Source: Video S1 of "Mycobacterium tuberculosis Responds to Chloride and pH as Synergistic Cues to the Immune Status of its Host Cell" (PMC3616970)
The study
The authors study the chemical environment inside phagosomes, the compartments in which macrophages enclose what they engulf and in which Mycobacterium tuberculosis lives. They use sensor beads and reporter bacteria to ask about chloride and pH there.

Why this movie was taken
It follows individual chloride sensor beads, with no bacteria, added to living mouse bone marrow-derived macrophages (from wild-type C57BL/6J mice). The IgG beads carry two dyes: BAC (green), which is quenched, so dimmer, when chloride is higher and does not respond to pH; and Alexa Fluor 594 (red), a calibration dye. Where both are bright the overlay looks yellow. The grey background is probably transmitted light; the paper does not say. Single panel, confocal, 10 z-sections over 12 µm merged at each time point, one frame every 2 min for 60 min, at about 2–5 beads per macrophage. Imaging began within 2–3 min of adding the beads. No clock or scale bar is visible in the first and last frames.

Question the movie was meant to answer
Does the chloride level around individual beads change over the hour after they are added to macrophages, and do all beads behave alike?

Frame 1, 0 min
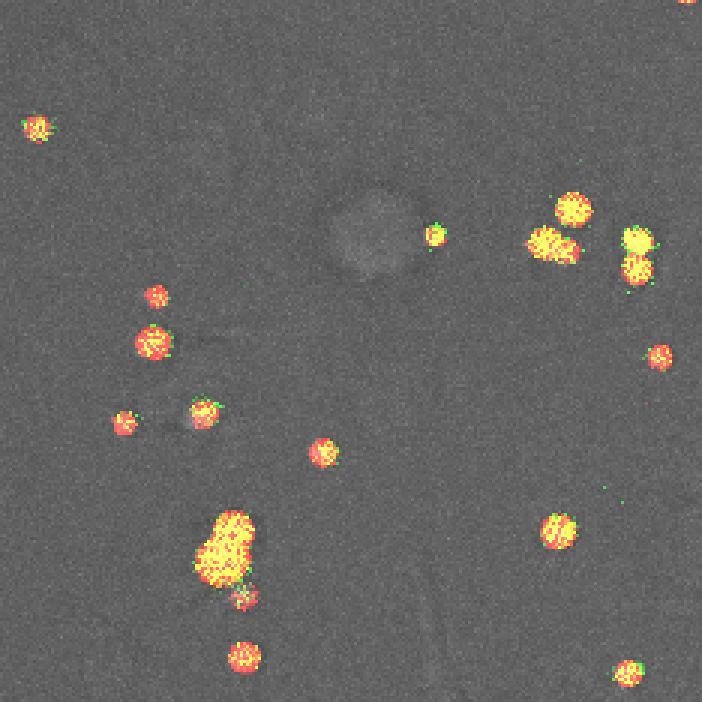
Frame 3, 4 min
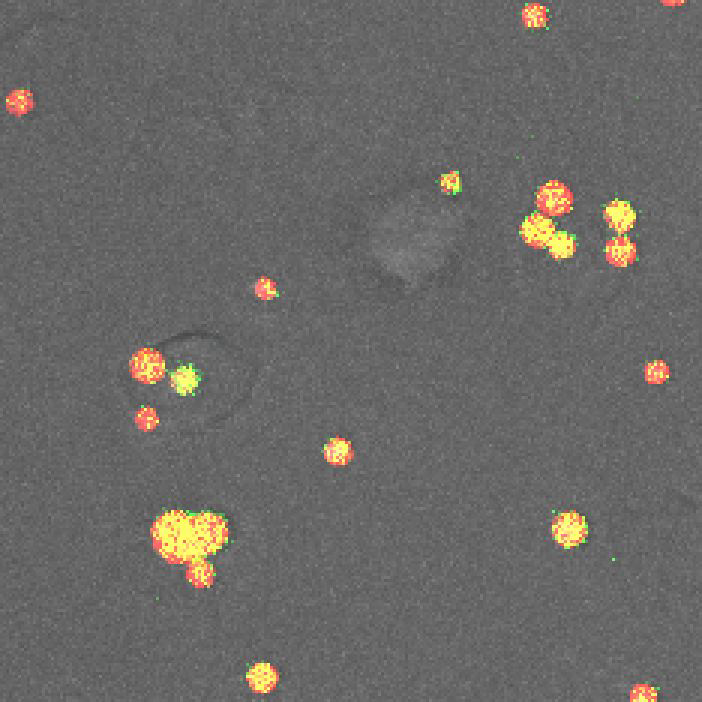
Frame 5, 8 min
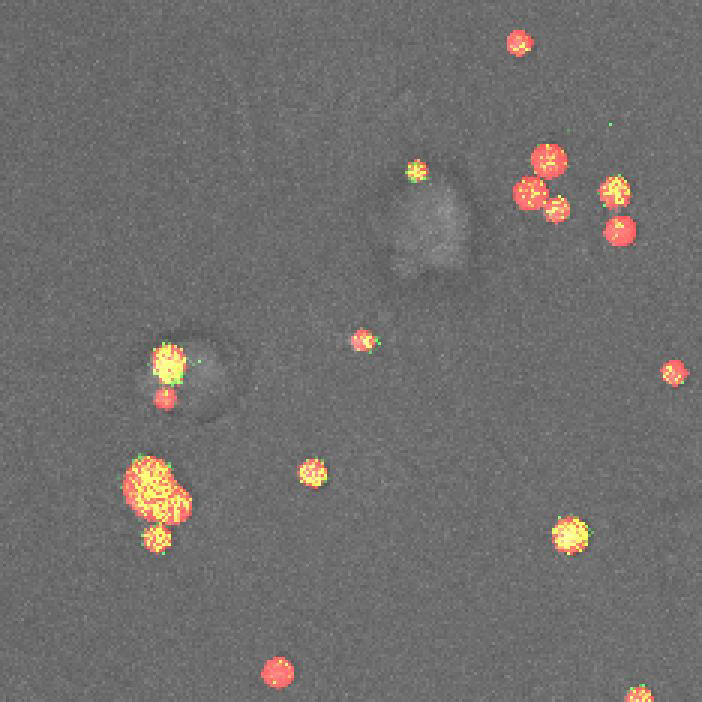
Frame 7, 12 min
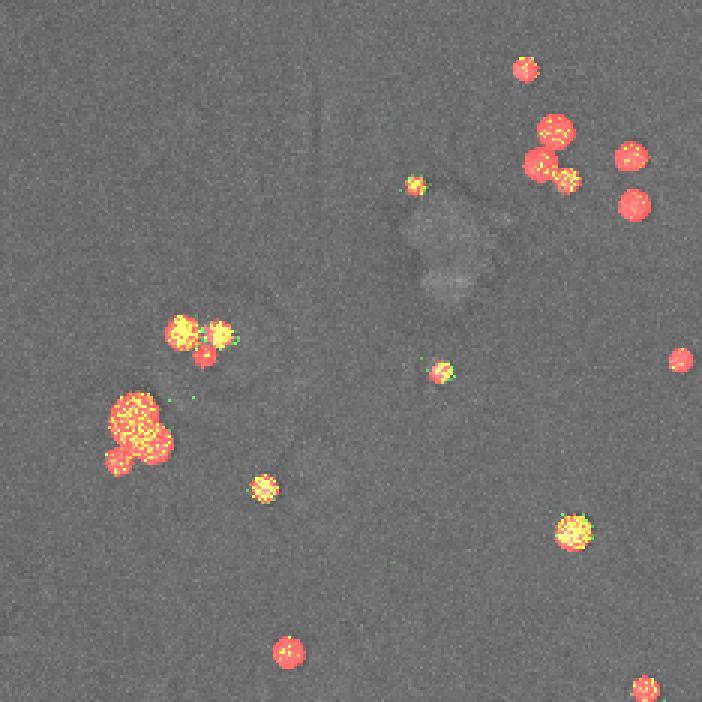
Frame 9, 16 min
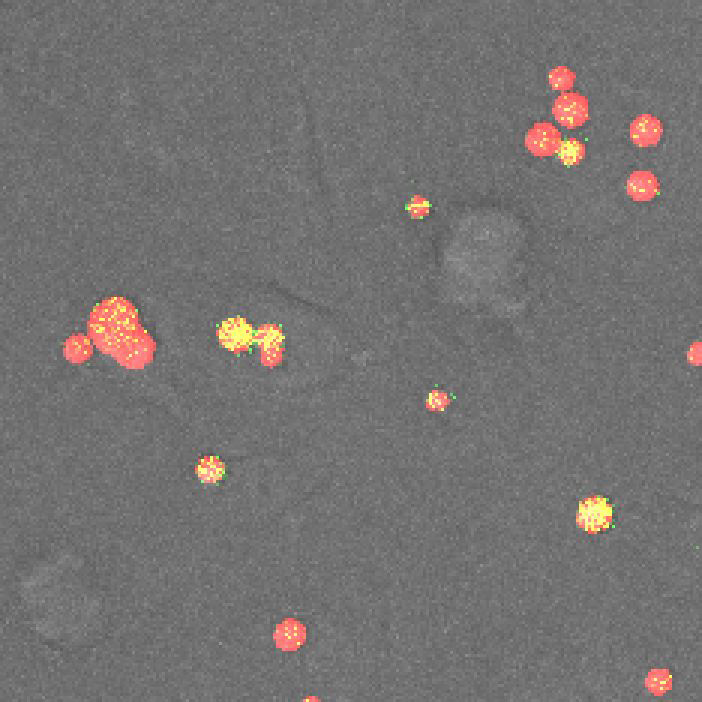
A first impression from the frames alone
BAC rises before it falls: some compartments may first lose chloride. Several beads gain BAC relative to Alexa before any lasting loss. The bead in the outlined macrophage, the cluster's small companion and the lowest bead rise by 4 min. The small single bead starts Alexa-dominated, becomes clearly BAC-richer around 10-12 min while travelling, then is fully quenched by 28 min. The upper-group bead rises after partial quenching. Early endosomes have been reported elsewhere to hold less chloride than the medium just after internalisation. A transient low-chloride stage in new phagosomes is therefore plausible (inference) and is hidden in any population average that falls steadily. Settling into the imaged depth or channel misregistration is the main rival.

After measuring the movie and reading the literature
Some beads briefly brighten before chloride rises
In one movie about 5 of 17 chloride-sensing beads fed to macrophages grew brighter for a few minutes before dimming, but the movie cannot tell whether chloride really fell around them or whether they were simply under-read at first.

What would decide the question could not be tested: the movie has no bead depth, no unsaturated red channel, no marker of phagosome sealing and no chloride-insensitive green dye. The brightening can be checked; its cause cannot.

Chloride dims the green BAC dye, so a bead that brightens before it dims might sit in a young compartment that first loses chloride. I compared displayed green in each bead with beads in medium alone (Video S2). None of 25 media beads rises more than 8 units above its first frame, and no window of any media track exceeds 21. Of 17 beads tracked in the macrophage movie, four rise by 29 to 45: the bead in the outlined macrophage, the cluster's companion, the lowest bead and the larger trio bead. A fifth, the upper-group bead, also brightens over the first 4 min, measured less exactly because it touches a neighbour, then swings several times before its lasting loss. The reader's lead example, the small single bead, stays within the null. Twelve of 17 do not rise beyond it, and none of five beads in Video S3 does.

The source paper plots this without remark. By eye, about three lines of Fig 1C fall by 17-25% before rising, and the red line matches the upper-group bead (Spearman -0.94; nine other tracks no stronger than -0.35). So at least that bead's swings are in the authors' own ratios and are not just display contrast.

What it means is open. Four of the five risers start dimmer than every media bead and end within the media range, as if green was under-read at first; two look lopsided or glare-covered. Against that, five of nine dim starters never rise, the fifth riser starts at a normal level, beads landing in medium do not start dim, and green is near its display ceiling, so an overshoot could be hidden. For a true chloride drop, Fig S3A shows the population ratio falling below its start under bafilomycin, though slowly and with other possible causes.

Early chloride loss in the first minute is already described for endosomes (PMC3510460), and early endosomes are quoted near 40 mM against 110 outside. What would be new is the same in single phagosomes over minutes. I give under-reading about 45%, leak or exchange about 20%, and a genuine early drop 20-25%. Green beads that ignore chloride, imaged with a sealing marker, would settle it.

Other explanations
(1) Genuine early chloride drop in new phagosomes, about 20-25%. For: about three lines of Fig 1C fall 17-25% first (eye-read); with bafilomycin the population ratio drops from about 0.8 to 0.69 at 10-40 min (Fig S3A); endosomes are said to extrude chloride in the first minute (PMC3510460). Against: 12 of 17 beads and 5 of 5 in Video S3 do not show it; sealing is unmarked; the bafilomycin dip is slower and may include drug or UV cell fluorescence.
(2) Leak, reopening or exchange with other compartments, letting a partly quenched bead return to medium chloride, about 20%. Fits the upper-group bead best (1 bead); no marker.
(3) Cell autofluorescence under UV, about 5%. Against: quenched beads in cells read near 0.
(4) Bleaching: wrong direction; media beads lose about 30% of displayed green in the hour.
(5) Noise or identity swaps, about 5-10% overall: the null rejects noise for four beads; identities in the trio and cluster rest on my per-frame assignment. Noise is the likely answer for the small single bead.

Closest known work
PMC3510460 (opened, passages): nearest. It says new endosomes may extrude Cl into the cytoplasm in the first minute because of interior membrane surface charge, citing Sonawane and Verkman 2003. Same: early luminal chloride loss. Differs: endosomes, within a minute. Left as new, if real: a 4-10 min version in single bead phagosomes.
PMC5526669 (opened, passages): early endosomes about 40 mM, late 70, lysosomes 108, extracellular 110; same dye; no time course in new phagosomes in the passages read.
PMC7940362 (opened, passages): CLC-driven chloride accumulation; no early dip in passages read.
PMC3616970 (source, opened): plots the falls in Fig 1C without comment.
PMC2172765 (Sonawane and Verkman 2003): tried, not in the open collection. PMC6042475: listed only, not opened.
Searches showed no title or opening reporting an early dip in single phagosomes.

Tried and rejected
Depth matching failed: Alexa is saturated, and correlations of green with bead area, red and transmitted overlay differ in sign between beads. Green-red centroid offsets showed no step that explains the rises. Automatic tracking lost identities in the trio and cluster; values there come from per-frame detections. My first reading that the upper-group bead shows no early rise was wrong: it had been tracked only from f3, and f1-2 measured by hand are lower. Only the red line of Fig 1C was matched to a bead. The small single bead's rise was rejected.

